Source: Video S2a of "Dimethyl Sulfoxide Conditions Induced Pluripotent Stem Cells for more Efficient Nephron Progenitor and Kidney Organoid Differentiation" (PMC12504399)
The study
The authors expose human induced pluripotent stem cells (hiPSCs) to 0, 1 or 2% DMSO for 24 h before starting kidney organoid differentiation, and examine the cells, their colonies and later differentiation.

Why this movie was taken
It is the no-DMSO control of a set of three (0, 1, 2%). The cells are the LUMC hiPSC line (LUMCi004-C, from a female donor's urine), not GFP-labelled, seeded as single cells on Geltrex about two days earlier and kept in mTeSRplus medium. Brightfield only, with no fluorescent marker. One field, apparently stitched from tiles: the horizontal and vertical brightness steps and black edges appear to be imaging seams. Stated timing is one image every 20 min over 24 h, but the file has 142 frames, so the true interval is uncertain (about 10 min if it spans 24 h). No clock or scale bar.

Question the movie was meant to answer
How do the number, shape and arrangement of hiPSC colonies behave over 24 h without DMSO, for comparison with treated wells?

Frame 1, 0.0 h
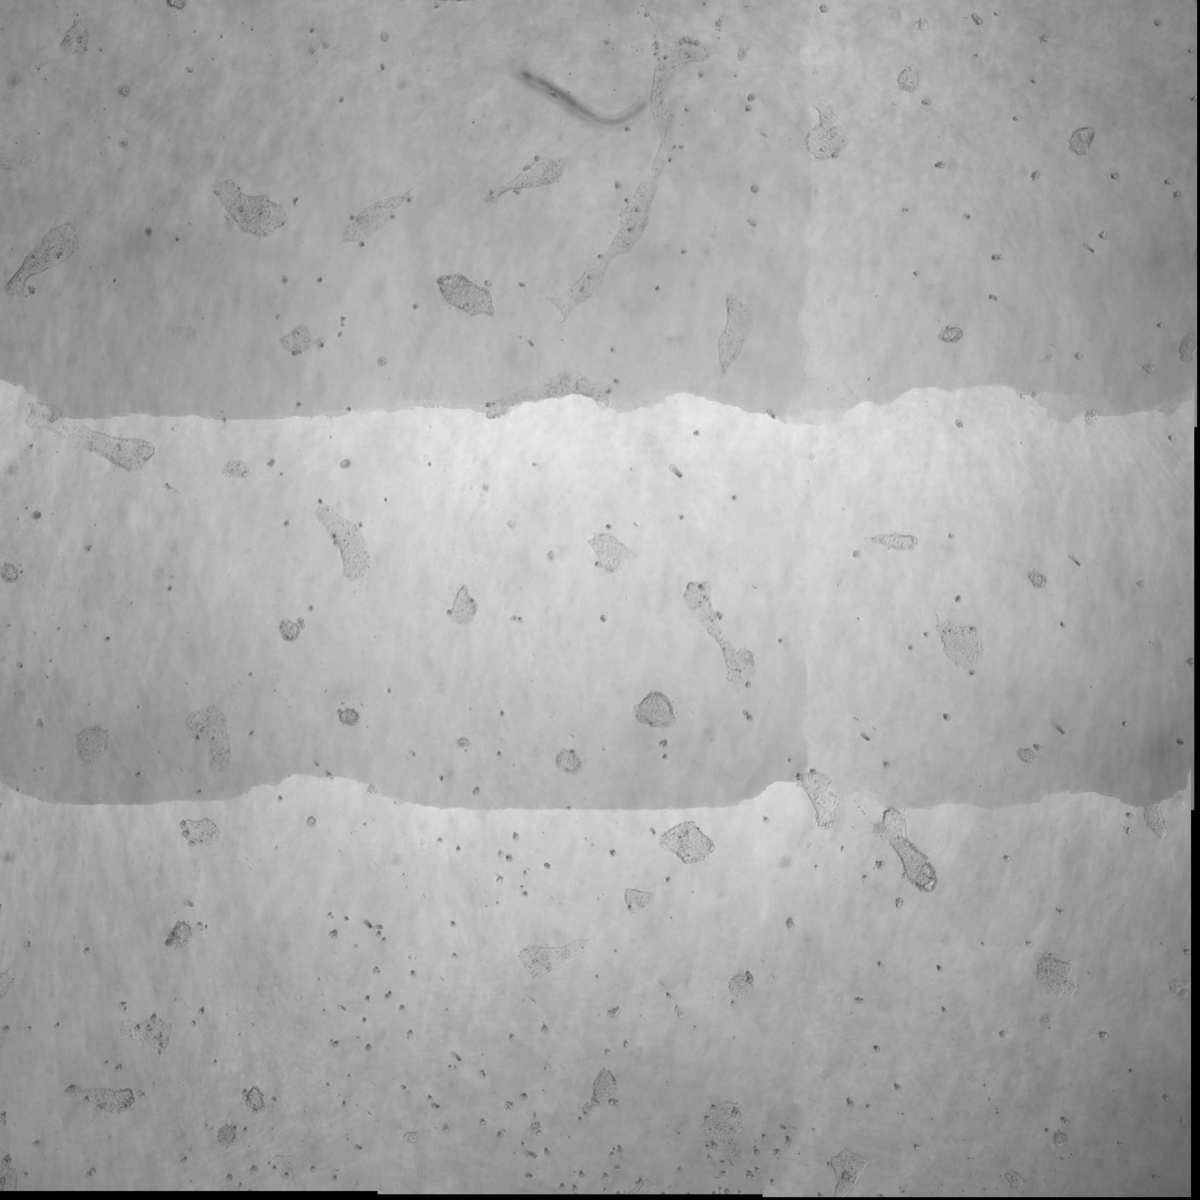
Human iPSCs are epithelial-like stem cells that survive poorly alone, so they live as colonies. In general, E-cadherin junctions join neighbouring cells, integrins grip the laminin-rich Geltrex, and actomyosin tension along the colony rim pulls it compact while edge cells spread and crawl outward. Growth factors in the medium, such as FGF2, sustain pluripotency and division. Colonies can therefore enlarge by proliferation, travel, merge or break up, and this well, probably the no-DMSO control, should give the baseline for judging treated ones.

About two days after seeding, the culture is sparse: several dozen small colonies sit as islands with much bare matrix between them, leaving ample room to grow and move. Their shapes suggest different balances of cohesion and spreading. Some are compact, with a dark, sharply refracting rim that suggests thicker, tightly packed cells; others are thin and faint, with tapered ends that probably reflect traction on the matrix. In the close-up, one colony is a dumbbell, two cell clusters joined by a narrow bridge; a single frame cannot say whether they are merging or pulling apart. The small dark bodies scattered between colonies are probably unattached or dying single cells and debris, consistent with poor survival in isolation.

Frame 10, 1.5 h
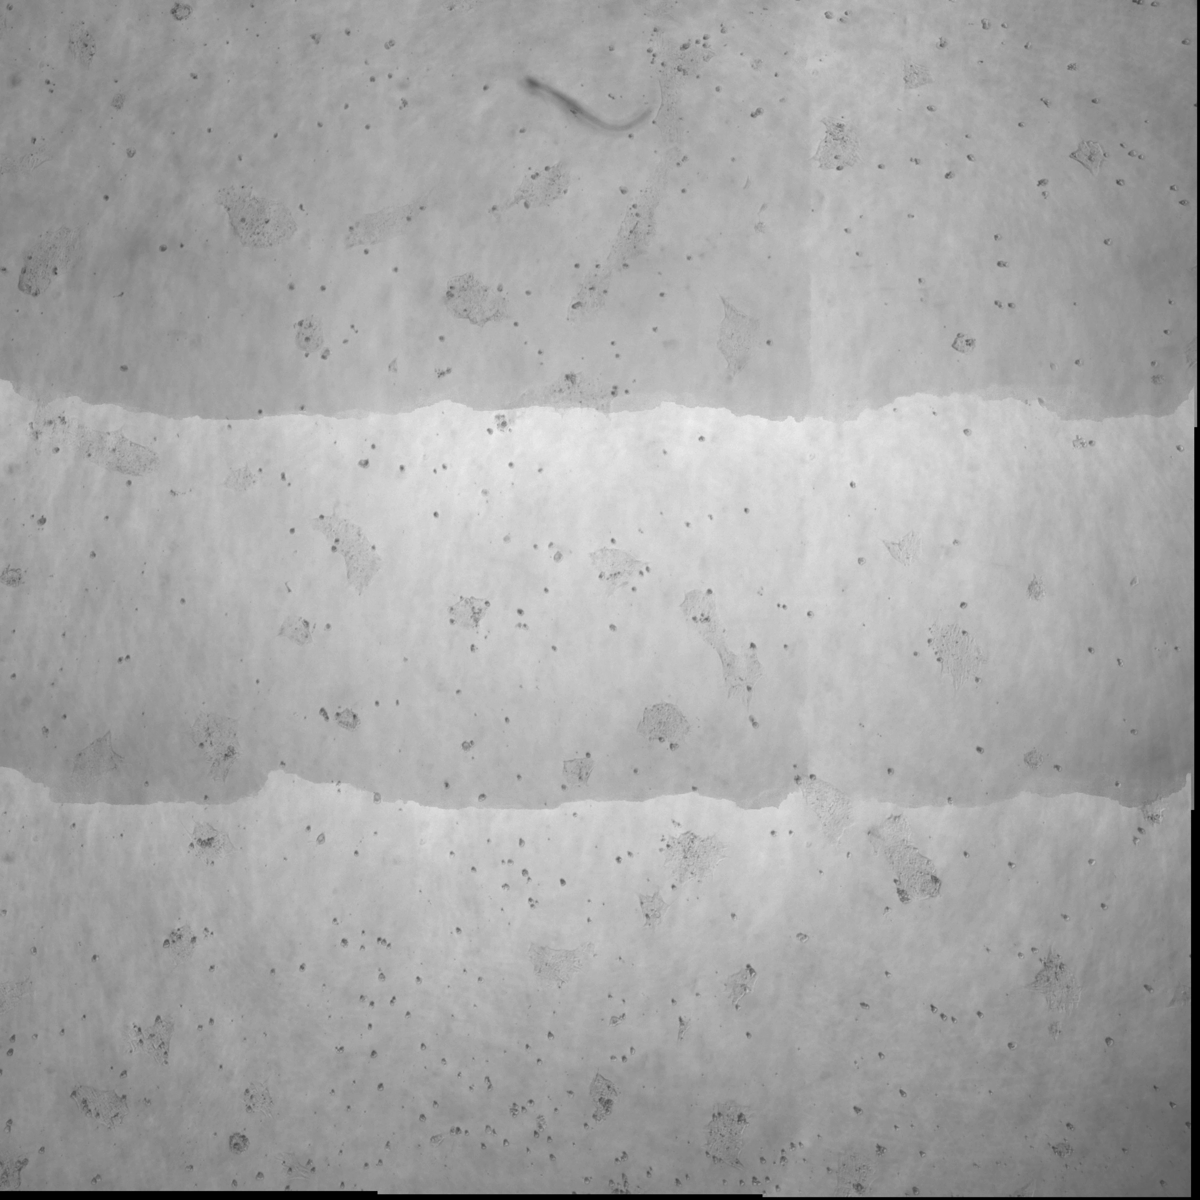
The colonies first tighten, then relax and spread, nearly in step across the well. During the first half hour several draw in: the small spindle-shaped colony beside the dumbbell shortens into a compact oval. From about 0.7 h they flatten, so that by 1.5 h dark, smooth rims have given way to faint, ragged, sometimes pointed edges. Some focus drift may add to the fading, but changed outlines and still-sharp small bodies argue against focus alone.

A likely mechanism is a fall in rim actomyosin tension while edge cells extend protrusions over the Geltrex. The synchrony suggests a shared cue rather than growth, which would be slower. In the two companion wells, probably 1 and 2% DMSO, colonies also tighten at the start, which fits a handling cue such as cooling or fresh medium. Their colonies are still mostly compact at 1.5 h, however, so such a cue alone does not explain when colonies spread.

More small dark bodies now lie on and around the colonies, probably dying cells shed from them; their number also rises on bare matrix, so settling contributes. The dumbbell stays joined by its bridge, so neither fusion nor separation is settled.

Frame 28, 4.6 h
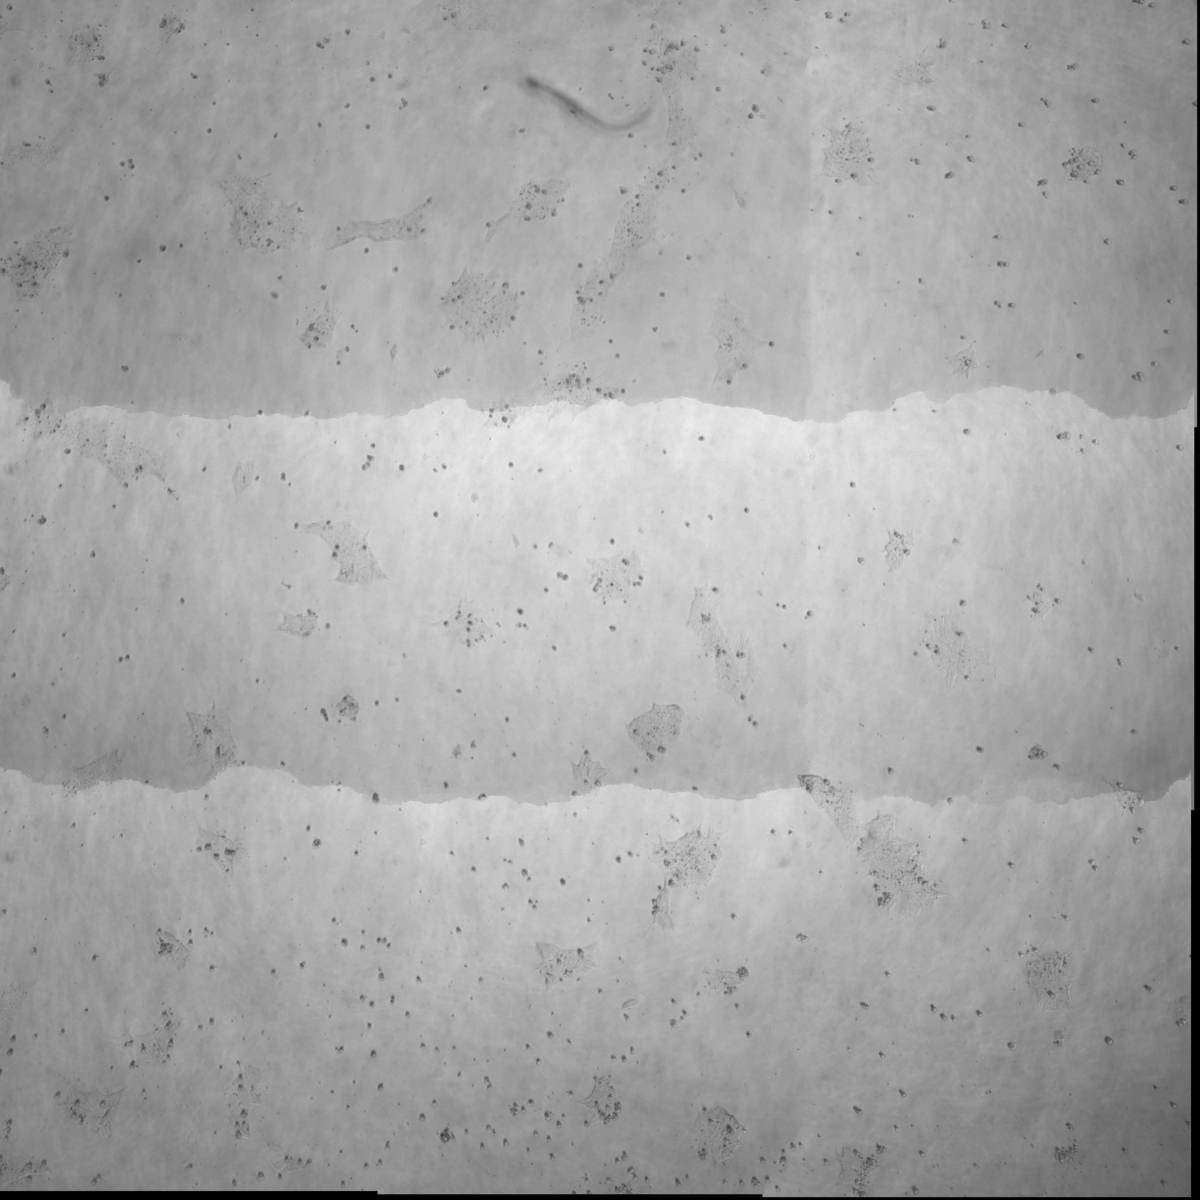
The colonies have stopped changing in step. Each now reshapes on its own, which fits local balances of cohesion and traction taking over from the early shared cue. One thin, angular colony has gathered into a compact, granular mass, while a formerly compact one has flattened until it is barely visible. Others stretch into strips with drawn-out ends, probably pulled by edge cells crawling in opposing directions.

Cohesion is winning in the dumbbell: by about 2.6 h its narrow bridge has widened, and its two clusters now form one continuous band of about the same length, forked at its lower end. This favours consolidation over separation, probably as cells move into the bridge and contractile edges straighten its waist. Below it, a small colony now appears joined to its larger neighbour, probably a merger beginning through new E-cadherin contacts. To the right of these, a short strip comes into contact with a large colony.

Many isolated dark bodies stay put while colonies shift and reshape, supporting dead cells or debris. The colonies cover roughly a third more matrix than at about 1.2 h. They thin as they broaden, so spreading explains this better than division, although division cannot be excluded.

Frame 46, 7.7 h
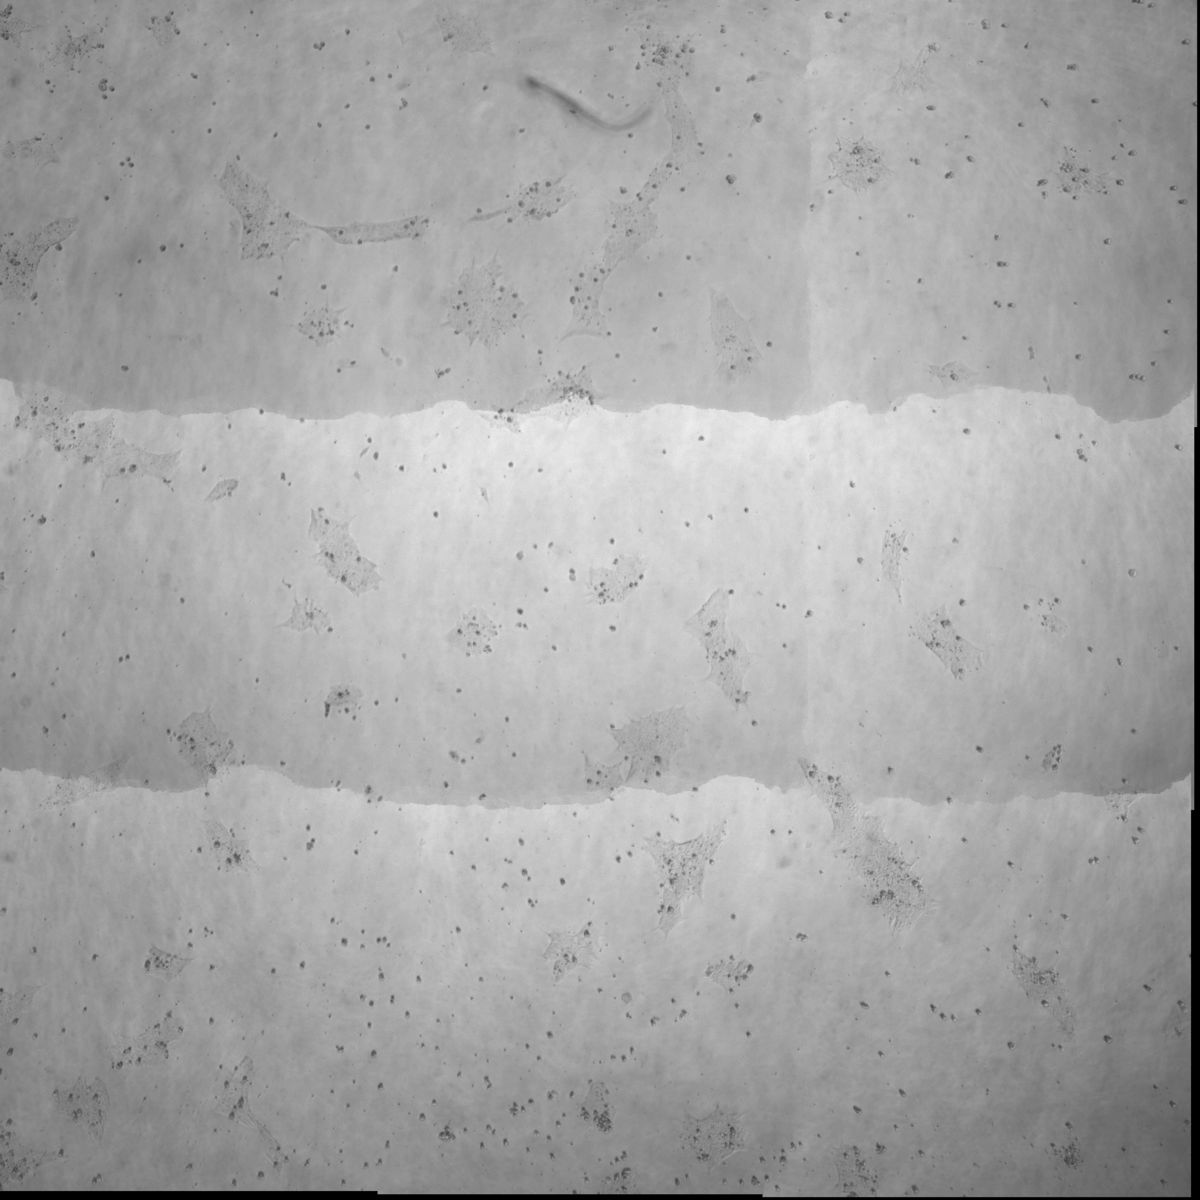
Neighbouring colonies are now making contact, and spreading is what brings them together. The compact, smooth-rimmed colony below the former dumbbell begins to flatten around 5.6 h, its rim fading as it broadens toward a small neighbour. The gap narrows from about 6.6 h, and by 7.7 h the two appear continuous. Probably rim tension drops, edge cells extend lamellipodia over the Geltrex, and E-cadherin contacts form where they meet, though brightfield cannot show those junctions. To their lower right, the strip and large colony that were just touching at 4.6 h share a widening neck from about 6 h, making one long colony.

Elsewhere, an elongated colony now links to the angular colony beside it through a thin process, while a third extends a tapered process toward its other end. Such tethers could lead to fusion or retract.

Compactness is proving reversible: the granular mass that gathered earlier has loosened, and another rounded colony has stretched into a strip. The former dumbbell remains one band, supporting consolidation. Merging can lower colony number without colony loss, while spreading raises area without requiring division.

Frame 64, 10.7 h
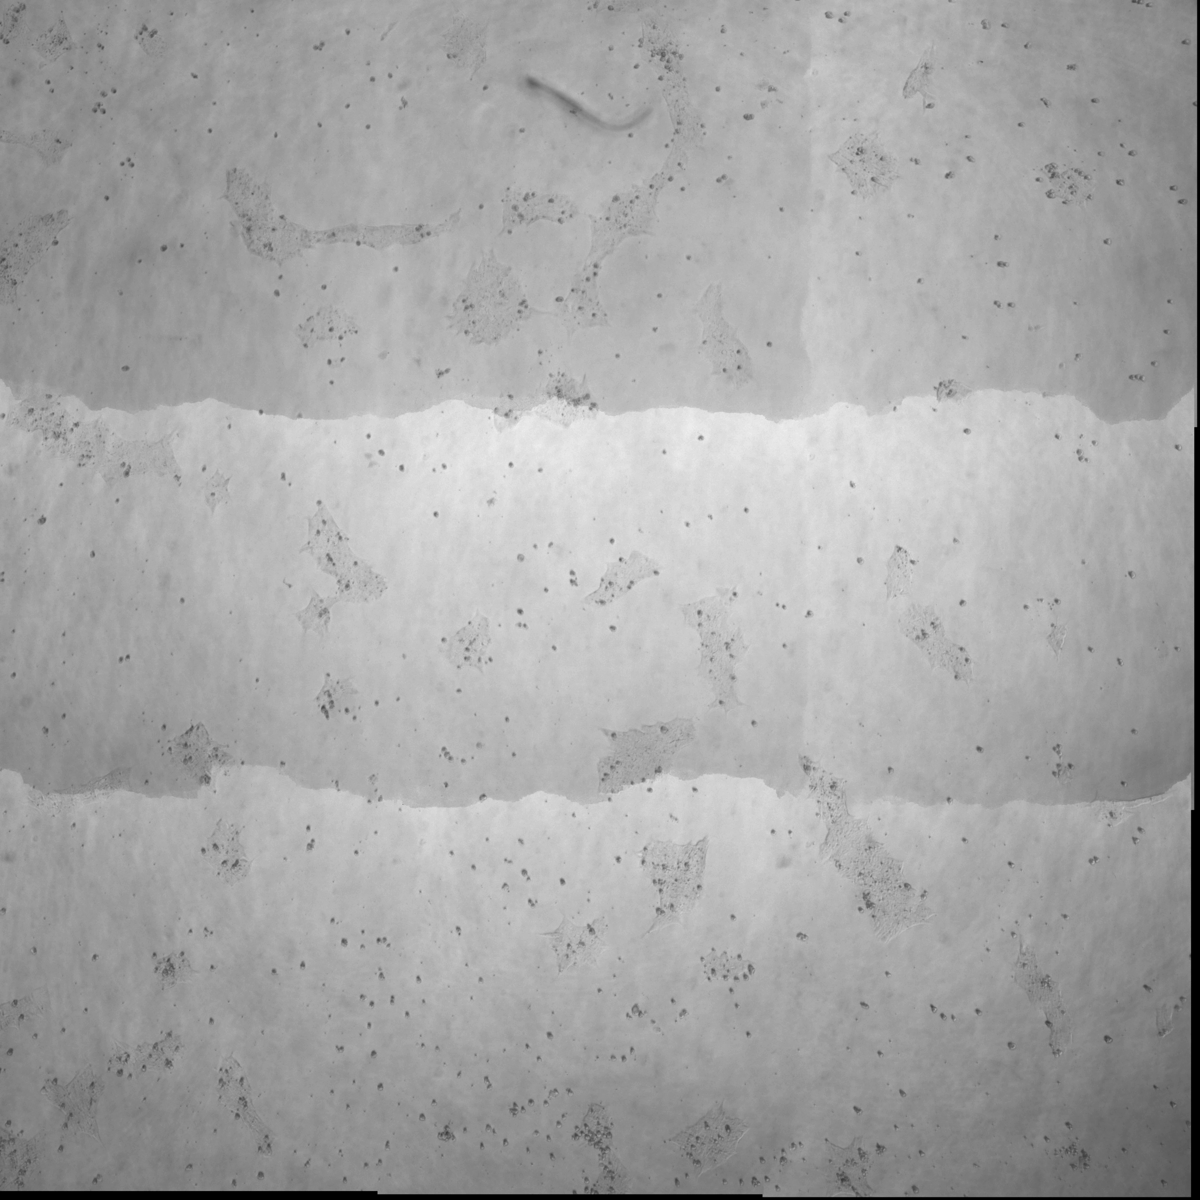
Cohesion now turns several contacts into shared colonies. The thin link between the elongated colony and its angular neighbour has thickened into a continuous, bent band, so that tether led to fusion. The third colony's reaching process behaves differently: its tip pinches off by about 9 h as a small spindle-shaped body, probably one or a few cells, which joins the elongated colony's free end by about 10.4 h while the rest withdraws. Colonies can therefore exchange cells without merging. Left of the former dumbbell, a strip-like colony joins the small one below it at about 10 h, a new contact.

Merged colonies also remodel as units. Below the former dumbbell, the pair that met by 7.7 h closes its notch by about 8.7–9.2 h and becomes one smooth-edged block, supporting a true merger. The angular colony beneath it pulls in its long arms late, mostly after 9.7 h. Probably new junctions couple the cells' actin networks, letting rim tension straighten concave edges and pull in extensions.

Colony number is falling locally through fusion, with no clear colony loss. Division may contribute, but individual cells cannot be resolved within colonies.

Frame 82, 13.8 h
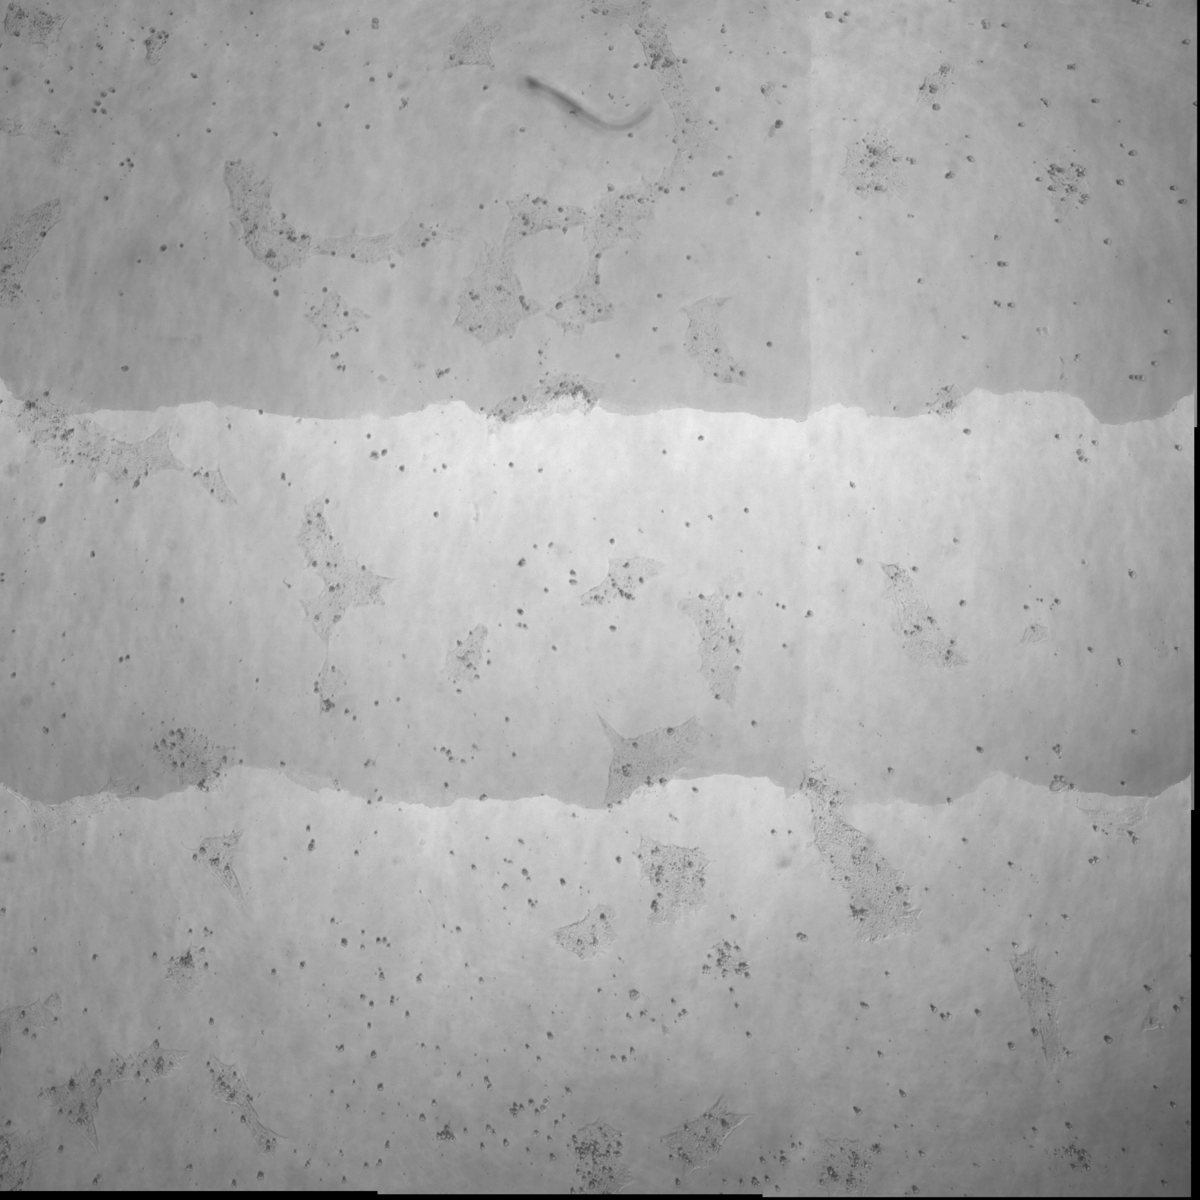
Fusion now builds networks rather than only pairs. In the upper well, separate colonies have joined by about 12.8 h into an open, nearly closed loop around bare matrix. Cells probably bridged the gaps by extending lamellipodia, then held on through new cadherin contacts. The joined strip left of the former dumbbell sends a thin process to the small colony below, and at far left another colony reaches its small neighbour. In the lower left, two more colonies fuse into one band by about 12.8 h. The two islands right of the dumbbell, linked at first by fine strands, become continuous between about 12.4 and 13.1 h.

The smooth-edged block did not settle: from 11.2 h one corner is drawn into a lengthening spike beside an inward-curving edge. This suggests a strongly adhering corner, with contractile actin pulling in the free edge between anchors, so fused colonies keep crawling. The colony beneath it rounds up instead.

One small colony below and to the right of that rounded one is reduced to a cluster of dark bodies with little visible sheet, possibly dying or just rounded up. Division remains unresolved.

